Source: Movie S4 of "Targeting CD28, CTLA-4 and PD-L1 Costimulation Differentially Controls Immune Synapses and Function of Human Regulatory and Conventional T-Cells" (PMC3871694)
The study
The authors use live microscopy of human T cell clones and blocking antibodies against CD28, CTLA-4 and PD-L1 to ask how these molecules affect T cell contacts with antigen-presenting cells (APCs), movement and calcium signals, comparing effector with regulatory T cells.

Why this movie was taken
It is the control condition for regulatory T cells (Treg), with no blocking antibody. Cells of a human Treg clone, rested for two weeks after their last stimulation, are loaded with the calcium probe Fura-2 AM and added to unstained allogeneic human EBV-transformed B cells, which serve as APCs, on a poly-L-lysine-coated chamber at 37°C. Bright field is combined with fluorescence: T cells are shown green when not activated and red when calcium rises; APCs have no colour. The first frame supplied shows no green. One image every 15 s, about 25 min in total. Single panel; no scale bar or clock is legible.

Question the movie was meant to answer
Without blocking antibody, do Treg contact the APCs, for how long, how do they move, and does their calcium signal change?

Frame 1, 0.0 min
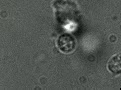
The system pairs human regulatory T cells (Treg) with allogeneic EBV-transformed B cells acting as APCs. From other work, a T cell crawls by actin-driven protrusion and scans APC surfaces. If its receptor recognises the foreign HLA-peptide complexes, PLCγ1 generates IP3, the ER releases calcium, and STIM1 opens Orai1 channels in the plasma membrane to sustain the rise. Sustained calcium usually slows the cell and stabilises an immune synapse. CD80 and CD86 on the B cell can engage CD28, which supports activation, or CTLA-4, which binds them more tightly and can limit arrest, though mouse Treg resist that effect more than conventional T cells do [PMC6277866]. PD-L1 adds another inhibitory input through PD-1. With no antibody here, all these pathways stay available, so the movie tests how long a rested Treg stays, how it moves, and whether Fura-2 reports a calcium rise.

At present no cell can be identified as a Treg. This image carries bright field only, with no fluorescence layer, so a lack of Fura-2 signal says nothing about cell type. The round, granular cell in focus and the similar one at the field's edge could be B cells, Treg or dying cells. The former abuts a larger, poorly focused body and a highly refractile one, whose identities and viability are uncertain; a blurred disc nearby may be a cell above the focal plane. Contact between Treg and APC cannot yet be judged.

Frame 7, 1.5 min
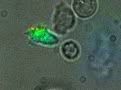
The first Treg has arrived and is touching or nearly touching APCs while its Fura-2 signal reads mostly as not activated. Fluorescence is shown only from 1.3 min, so cell type could not be read before then, but no cell of any kind lay at this spot at 1.0 min. The Treg is already elongated at 1.3 min beside the large granular cell, and neighbouring cells changed position in the same step, so it probably did not crawl in and a recording gap is likely. The blurred bodies passing at 0.8 min suggest cells settling or being carried by fluid.

By 1.5 min it has slid and swung along that cell, which is unlabelled and so probably a B cell, by most of a body length, and its tapered end now points at the smaller round one. For 15 s this is fast for T cell crawling, so drift may add to actin-driven motion. Its polarity fits scanning rather than arrest. The red specks along one edge probably reflect misalignment between exposures, not local calcium entry. The refractile body and blurred disc were transient, so probably floating material.

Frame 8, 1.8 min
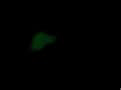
The Treg stays close to where it was beside the APCs, with no sign of a calcium rise: its remaining Fura-2 signal still reads as not activated, and no activated-state signal appears. The bright-field image is missing and the whole frame is dark, so the weaker signal cannot be read as a fall in calcium or loss of dye, and a small rise could be missed.

The cell still looks polarised, with a broad body and a narrower end facing where the APCs lay. That end has barely moved while the bulk of the body has shifted to the other side of the cell's axis, a smaller displacement than in the previous interval. This would fit a Treg holding on by its tip while actomyosin reshapes the body behind it, but passive pivoting or the blurred outline could look the same. With the B cells invisible, whether contact persists cannot be judged.

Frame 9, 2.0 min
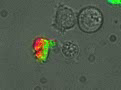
The Treg now shows its first substantial activated-state signal, which may mark the start of a calcium rise. This signal fills roughly half the body, on the side away from the small granular cell, while the other half and the narrow process still read as not activated. Free calcium normally spreads across so small a cell within seconds, so this sharp split is probably not a true standing gradient. Movement between the two Fura-2 exposures could produce it. A second Treg at the field's edge shows no activated signal, which argues against a simple offset across the field but does not exclude movement by this cell.

The Treg's tip has stayed nearly in place while its body has swung and lengthened, strengthening the idea of a tethered end. That process points toward the granular cell, probably an APC, but a small gap leaves contact unproven. The body is clear of the larger ruffled cell, so any receptor signalling would have to come through the tip or from earlier contact.

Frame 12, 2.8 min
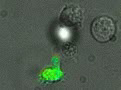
The Treg is crawling away from the small granular cell, and its calcium signal has already returned to baseline. The activated-state signal spread through most of the body at 2.3 min, shrank to one side by 2.5 min and is gone now, while the cell kept moving at a similar pace. This makes movement between exposures a less likely sole explanation and favours a real but brief rise, under a minute. Probably the stores released calcium and pumps cleared it without lasting Orai1 entry; no APC trigger can be assigned.

The broad body leads, now with a fine ruffled fringe suggesting actin protrusion, and the narrow process trails and has begun to follow. That process is therefore probably a uropod, possibly lightly attached, rather than the scanning tip I suggested earlier. The Treg has not arrested or formed a visible stable synapse. The second Treg left the field without visible activation, and the two larger unlabelled cells have separated.

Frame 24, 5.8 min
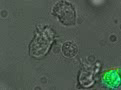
The Treg keeps crawling rather than arresting, and its calcium shows a second brief rise. Activated-state signal fills about half the body at 3.3 min, is patchy by 3.8 min, and is nearly gone from 4.3 min while the cell keeps moving at a similar pace. Movement between exposures therefore cannot explain it alone. No APC visibly touches the Treg at 3.3 min, though part of its body lies outside the field, so the trigger is unknown. A contact need not be required: in other work, human T cells crawling alone show intermittent Orai1-dependent calcium signals [PMC5747518]. Those coincided with pauses, which this cell does not make, so brief store release remains equally possible.

The Treg covers roughly a body length per minute. Its process swings toward the direction of travel and a second one appears by 5.3 min, so my uropod reading now looks doubtful; these are probably exploratory protrusions.

Two ruffled, unlabelled cells, probably B cells, have crawled in, while the small granular cell stays put. By 5.8 min one lies beside the now rounder Treg: the APC also helps create the encounter. Contact is unresolved, and calcium remains at baseline.

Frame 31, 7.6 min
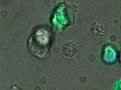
A new Treg has made the movie's clearest APC contact so far, and this contact has not visibly raised its calcium. It first shows at 6.3 min beside the upper unlabelled cell, probably a B cell; the blurred labelled body at the corner at 6.1 min is too far away to be the same crawling cell. Its border meets the B cell by about 6.8 min, while most of it is still outside the field, and it is pressed broadly against or over that cell from 7.1 min. At 7.6 min it is still there, after somewhat less than a minute of demonstrable contact, with no clear activated-state signal. It keeps changing shape and sliding along the B cell, extending its lower end toward the neighbouring large cell. This suggests actin-driven scanning by adhesion without enough receptor signalling to arrest it; CTLA-4 could contribute, but nothing here tests that.

The first Treg stays beside its ruffled partner until about 6.6 min, then they separate, its visible part remaining at baseline. That encounter was therefore brief, whether or not the membranes touched.

Another Treg appears abruptly at 7.6 min, round and slightly defocused, so it probably settled from the medium. The large cell has withdrawn its ruffles and rounded up before the refractile body overlies it.

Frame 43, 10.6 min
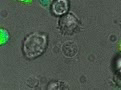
The Treg that was spread over the upper B cell has let go and crawled off, with its calcium still reading as baseline. By 8.1 min its body has slid clear, leaving only a narrow process at the B cell. That process still reaches the B cell's edge at 8.6 min, then separates by 9.1 min. Contact therefore lasted about two minutes, ending by detachment of a trailing tether, probably a uropod whose integrin adhesions were the last to release. Adhesion without a visible calcium rise fits scanning, although a pulse between frames could be missed.

The round Treg that settled earlier is not idle: it moves about one body diameter inward by 8.8 min, toward the compact cell, then reverses and leaves the field by about 10.4 min without activation. It shows no clear protrusions, so drift may contribute. Other Tregs pass at the field edges without clear activation; the mixed signal at one edge at 10.6 min is too cropped to read.

The refractile body now looks like a compact, round, unlabelled cell rather than floating material. It slides across the ruffled B cell between 9.1 and 10.6 min, so the unlabelled cells also meet one another.

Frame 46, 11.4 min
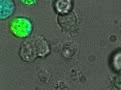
A Treg has moved up beside the large unlabelled cell, probably a B cell, without a clear calcium rise. The Treg entered at the field's edge and advanced about one body length in 45 s, so it has not arrested. Its blunt front at 10.9 min gives way to a nearly round outline, and by 11.4 min it skirts the B cell with membrane contact unresolved. The thin mixed-signal rim on its trailing side, with an opposite fringe in front, fits movement between Fura-2 exposures rather than local calcium entry.

The Treg shows no obvious leading protrusion, so rolling or drift could contribute. However, the refractile cell across the field moves the opposite way, which argues against uniform flow.

The large B cell spreads ruffles on its far side and becomes two-lobed by 11.4 min, probably through actin-driven protrusion rather than division or a synapse. The upper B cell smooths and loses much of its ruffling while staying against the compact cell. Another labelled cell enters with a dimmer, different signal balance that cannot be read as activation.

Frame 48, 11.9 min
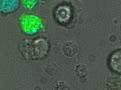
The Treg has repolarised and is crawling past the large B cell without arresting or showing a clear calcium rise. It travels about half a body length in 30 s, close to the pace of the first Treg, while its round body broadens and then draws out a short pointed process on its leading side by 11.9 min. This front weakens the rolling or drift I considered and favours actin-driven migration. A narrow gap still separates the Treg from the B cell, so this is a close pass rather than a demonstrated contact, and receptor engagement cannot be assumed.

The B cell fills in its lower notch by 11.6 min, then shows a curved fold on the side facing the Treg. Such quick reversal supports ruffling over division, although two overlapping cells remain possible.

Another Treg, also at baseline, advances with a tapered end toward the first, perhaps following it by chance. The compact unlabelled cell has slid almost completely over the upper B cell, which would hinder Treg access there.

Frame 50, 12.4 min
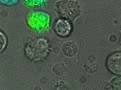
The Treg keeps migrating past the large B cell without arresting, and its calcium still reads as baseline. Its advance slows to about a third of a body length in 30 s. By 12.4 min its pointed process has been replaced by a broad, blunt edge, probably through rapid actin remodelling at the front. Two flat unlabelled bodies beyond the B cell shift the same way at a similar pace, so passive drift may contribute more than I suggested.

The compact unlabelled cell slides off the upper B cell, which reappears behind it, and moves beside the Treg's new front. A possible encounter is therefore forming, though a narrow gap remains and the compact cell's identity is uncertain.

The large B cell loses its two-lobed outline and becomes one rounded, ruffled body, favouring reversible ruffling over division or overlapping cells. The second Treg broadens and moves in the same direction, also without clear activation.

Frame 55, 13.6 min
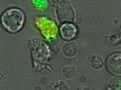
The Treg now shows a third calcium rise, and this one coincides with close APC-side encounters. The cell had already slowed before its calcium moved, so here slowing precedes the rise rather than following it. Activated-state signal starts to strengthen at 12.6 min, as the compact unlabelled cell reaches the Treg's front, is clear by 13.1 min, peaks at 13.4 min when it fills most of the body, and partly fades by 13.6 min. The second Treg beside it stays at baseline, so an overall imaging change is unlikely, though the unsignalled patch at 13.4 min may come from movement between exposures or from the recording's coarse colour detail. Receptor-driven store release with Orai1 entry is plausible. By 13.6 min the Treg's flank meets the compact cell with no gap that can be resolved, but that cell's identity is unknown and membrane contact is not proven.

The Treg advances only about a fifth of a body length up to 13.1 min, then elongates and pushes its tapered end between the compact cell and the large B cell. It pauses rather than arrests.

The large B cell polarises, leaving ragged, probably retracting processes at its far end. The upper B cell stretches smoothly toward the compact cell, suggesting that they adhere. A round unlabelled cell nears the Treg's rear, but they then separate.

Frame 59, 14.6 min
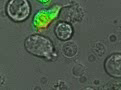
The Treg abandons the gap between the compact cell and the large B cell and reverses toward the upper B cell as its third calcium rise partly decays. Mixed signal holds nearly steady through 14.1 min, then drops by 14.4 min and levels off. It does not return to where it began: the activated-to-resting signal ratio at 14.4 to 14.6 min is still about twice its value before the rise. Pumps are therefore probably working against some continuing release or Orai1 entry, rather than clearing a finished pulse. The red rim at 14.6 min lies on the side the Treg is leaving, so it probably reflects movement between exposures.

The former tapered front retracts while a new process grows from the opposite end at 13.9 min, narrowing by 14.6 min to a tip at the upper B cell's edge. A fine strand continues there, perhaps a membrane tether or the B cell's own margin. This looks like repolarisation and renewed scanning, not synapse arrest.

The upper B cell loses its smooth stretch and ruffles away from the compact cell, so any adhesion was weak. The large B cell crawls after the Treg, gathering its ragged processes into a uropod-like knob, which supports rear retraction.

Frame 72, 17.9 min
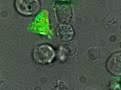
The Treg has now become confined among the APCs, and it fires a fourth, stronger calcium rise without settling into a stable synapse. The rise builds from the level left by the third rather than from baseline: activated-state signal grows from 14.9 to 15.2 min, dominates the body at 15.7 min, dips at 16.2 min, rebounds at 16.7 min and falls to a low level by 17.4 min. The Treg above it stays at baseline at 15.7 min, which favours a real rise. Repeated release with intermittent Orai1 entry would give such a waxing and waning signal. The narrow process reads less activated than the body at the peak, but recorded colour is too coarse to call this local calcium.

The Treg's process lies along the upper B cell during the first peak. A spur then reaches toward the round unlabelled cell at 16.2 min, the flank abuts it during the rebound, and by 16.9 min the Treg has withdrawn the process and presses its tip against that round cell with no visible gap. It stays close alongside to 17.9 min. This is probably an APC contact of about a minute or more, yet calcium falls while it lasts.

The Treg ends less than half a body length from where it began, having spread a ruffled edge toward the large B cell at 17.4 min and become three-cornered. It is scanning in place, so my claim that it was leaving for the upper B cell was premature. The large B cell rounds, ruffles and rounds again rather than following. The upper B cell elongates and now abuts the compact cell.

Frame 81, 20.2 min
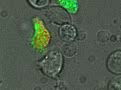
The Treg stays among the APCs and fires a fifth calcium rise, again without a stable synapse. It first extends a fine process toward the large B cell at 18.2 min. Mixed signal follows from 18.4 min, activated-state signal peaks at 19.2 min, dips, recovers at 19.7 min and is fading by 20.2 min. That order fits receptor-driven store release, with the recovery perhaps a second release or Orai1 entry, but a narrow gap leaves contact with the large B cell unproven. The Treg's upper end lies close to the round unlabelled cell until about 18.7 min, after which that cell draws away; the rise begins beside it and outlasts the separation.

A patch in the narrow end reads close to the resting level while the body rises, and it travels with the cell. The thin process of an earlier Treg did the same during its pulses, so this may belong to thin regions and coarse recorded colour rather than to calcium; dye trapped in an organelle is only one possibility.

The Treg shifts by less than half a body length while withdrawing and rebuilding its edges: it is confined but still scanning. The large B cell edges away, then sprouts pointed processes by 20.2 min. Another Treg slides along the spreading upper B cell at baseline, so proximity alone does not guarantee a visible rise.

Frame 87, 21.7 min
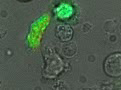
The Treg's fifth calcium rise rebounds before it largely clears, so the fading I noted at 20.2 min was a dip. Mixed signal at 20.5 min gives way to stronger activated-state signal in the broad end, peaking around 21.0 min, and resting-state signal dominates by 21.7 min. This episode has lasted about three minutes. Because the signal never fell back to its entry level between the third, fourth and fifth rises, the cell's calcium has in effect stayed raised, with repeated peaks, for about nine minutes. Repeated store release alone could do this only if the stores refill, so intermittent Orai1 entry probably takes part. The narrow end rises less than the broad end rather than not at all, which argues against a simple pocket of trapped dye.

The Treg shifts little but swings its narrow end toward the upper B cell, then becomes elongated. The large B cell meanwhile pushes a blunt lobe beside the Treg's other end by 21.5 min and withdraws it by 21.7 min; contact with either B cell is unproven.

The other Treg slides down and rounds over the flattened upper B cell, still at baseline. The thin skirt around it could be B cell membrane or its own lamella.

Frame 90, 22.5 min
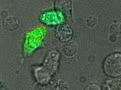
The first Treg's calcium settles further toward baseline after its fifth rise, and the cell meets the other Treg rather than stabilising on an APC. By 22.0 min its narrow end reaches the other cell's flank; it then tilts away, lengthening its opposite end before becoming broader and shorter by 22.5 min. Apart from scattered mixed signal, neither Treg shows a new calcium rise, so this touch or near-touch is probably incidental and not a receptor trigger.

The other Treg stretches from round to oval and slides about half a body length, partly off the upper B cell. The B cell's margin appears to continue across the Treg's body, which supports overlap and probable contact. The skirt I could not assign was therefore probably B cell membrane. Adhesion with movement and no calcium rise again looks like scanning.

The large B cell elongates, brings its blunt end very near the first Treg at 22.2 min, then bends away and pushes out a pointed lobe from its far end, so that encounter lasts at most tens of seconds.

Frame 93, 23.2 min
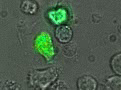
The first Treg leaves the other Treg and turns toward the large B cell, still scanning without arrest. Its rear stays rounded while its far end broadens into a scalloped edge at 23.0 min, then narrows by 23.2 min to a fine process aimed at that B cell. This probably reflects actin protrusions competing until one dominates, while the body advances roughly a third to half its length. Mixed signal strengthens slightly at 23.0 min and recedes within 15 s, so I do not count a sixth calcium rise.

The large B cell draws back its blunt end and spreads sideways into a broad, ragged-edged cell, so a gap remains and the APC's own movement limits the encounter.

The other Treg contracts from oval to compact and moves back over the upper B cell, still at baseline. The margin crossing it disappears, and faint signal now lies over the surrounding skirt. My assignment of that skirt to B cell membrane is therefore less secure: it could include Treg lamella, though out-of-focus glow is possible.

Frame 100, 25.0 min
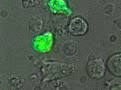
The first Treg abandons its approach to the large B cell and rounds up without arresting. Its fine process shortens by 23.7 min and leaves only a small side lobe at 24.2 min, while a new corner forms at the opposite end by 24.7 min, pointing toward the upper B cell. This fits one actin protrusion collapsing as another takes over, with little net travel. Weak mixed signal at 24.2 to 24.5 min falls by 24.7 min, close to the level the cell had on entry, so this is at most a small, brief calcium fluctuation.

The other Treg elongates and crawls off the upper B cell at baseline, trailing a narrow process, probably a uropod. A flat, granular unlabelled body is left behind, which strengthens the view that much of the skirt was B cell membrane. The compact cell shifts away and spreads within about 30 s, so it is probably alive and adherent.

Over the movie most Treg encounters here are brief, but one Treg stays among the same unlabelled cells for over twelve minutes, ending about one body length from where its calcium began to rise. It keeps remodelling throughout and shows no demonstrated stable synapse. That resembles motile, prolonged scanning, which other work shows can be durable without a stable synapse [PMC5775504]. CTLA-4 or PD-L1 involvement remains untested.

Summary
Regulatory T cells (Treg) crawl by remodelling actin and scan B cells; receptor recognition can release stored calcium, and Orai1 entry is needed to sustain the rise. Fluorescence is shown only from 1.3 min, so no Treg can be identified before then. One then crawls through and shows two calcium pulses (2.0 to 2.5 and 3.3 to about 4.3 min) without arresting. Another meets the upper B cell at about 6.8 min, overlaps it from 7.1 min and detaches by 9.1 min, with no visible rise. A further Treg enters around 10.9 min, passes the large B cell at baseline (11.9 min), slows, then stays among the unlabelled cells. Its calcium starts up at 12.6 min and peaks at 13.4, 15.7, 16.7, 19.2, 19.7 and 21.0 min without returning to its entry level in between, while it extends and withdraws protrusions. It is rounder and near its entry level by 25.0 min. This fits repeated release with intermittent Orai1 entry, but the mechanism is inferred. The B cells also crawl, ruffle and change shape, helping to make and break encounters.

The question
Partly. Treg do approach APCs, and the best-supported contact lasts about two minutes (6.8 to 8.8 min), ending with a trailing tether. One Treg also presses its tip on a round unlabelled cell (16.9 to 17.2 min) and stays among the same cells for over twelve minutes, but individual membrane contacts there cannot be timed. Movement ranges from about one and a half body lengths per minute (2.0 to 2.8 min) to scanning in place (14.6 to 25.0 min), without a demonstrated stable synapse. Calcium does change: two brief pulses in one Treg, and about nine minutes of raised, fluctuating signal in another (12.6 to 21.7 min). Yet activated-state signal fills most of a cell for no more than two consecutive images here, whereas in the same study's Treg movie with a CD28 antagonist it does so for about eleven minutes. The clearest contact shows no rise, so linking contact to calcium is unresolved. With few cells and no antibody in this movie, it cannot show what CTLA-4, PD-L1 or CD28 contributes.

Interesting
1. One Treg's calcium fluctuates for about nine minutes without resetting while it stays among APCs. It slowed before the rise began (12.4 then 12.6 min). This could mean repeated weak receptor signals, or intrinsic signalling: crawling human T cells show Orai1-dependent calcium signals without contact [PMC5747518]. I am fairly confident of the fluctuation, not its cause. Test: ratio imaging with a membrane dye, comparing HLA-blocked APCs, no APCs and Orai1 inhibition.

2. Unlabelled cells, probably B cells, crawl, ruffle and withdraw within tens of seconds (compare 5.8, 20.2 and 25.0 min), so APC movement may limit contact time. I am confident of the shape changes, less of their effect. Test: label B cells, then fix them or inhibit their actin before adding Treg, and measure contact duration.

3. Narrow ends read less activated than the body in two Tregs (2.0 to 3.5 and 15.4 to 21.5 min). Thin regions, coarse recorded colour or movement between exposures could explain this, so trapped dye or a real calcium gradient is a low-confidence reading. Test: simultaneous dual-channel imaging at full resolution with a cytosolic genetic calcium sensor.

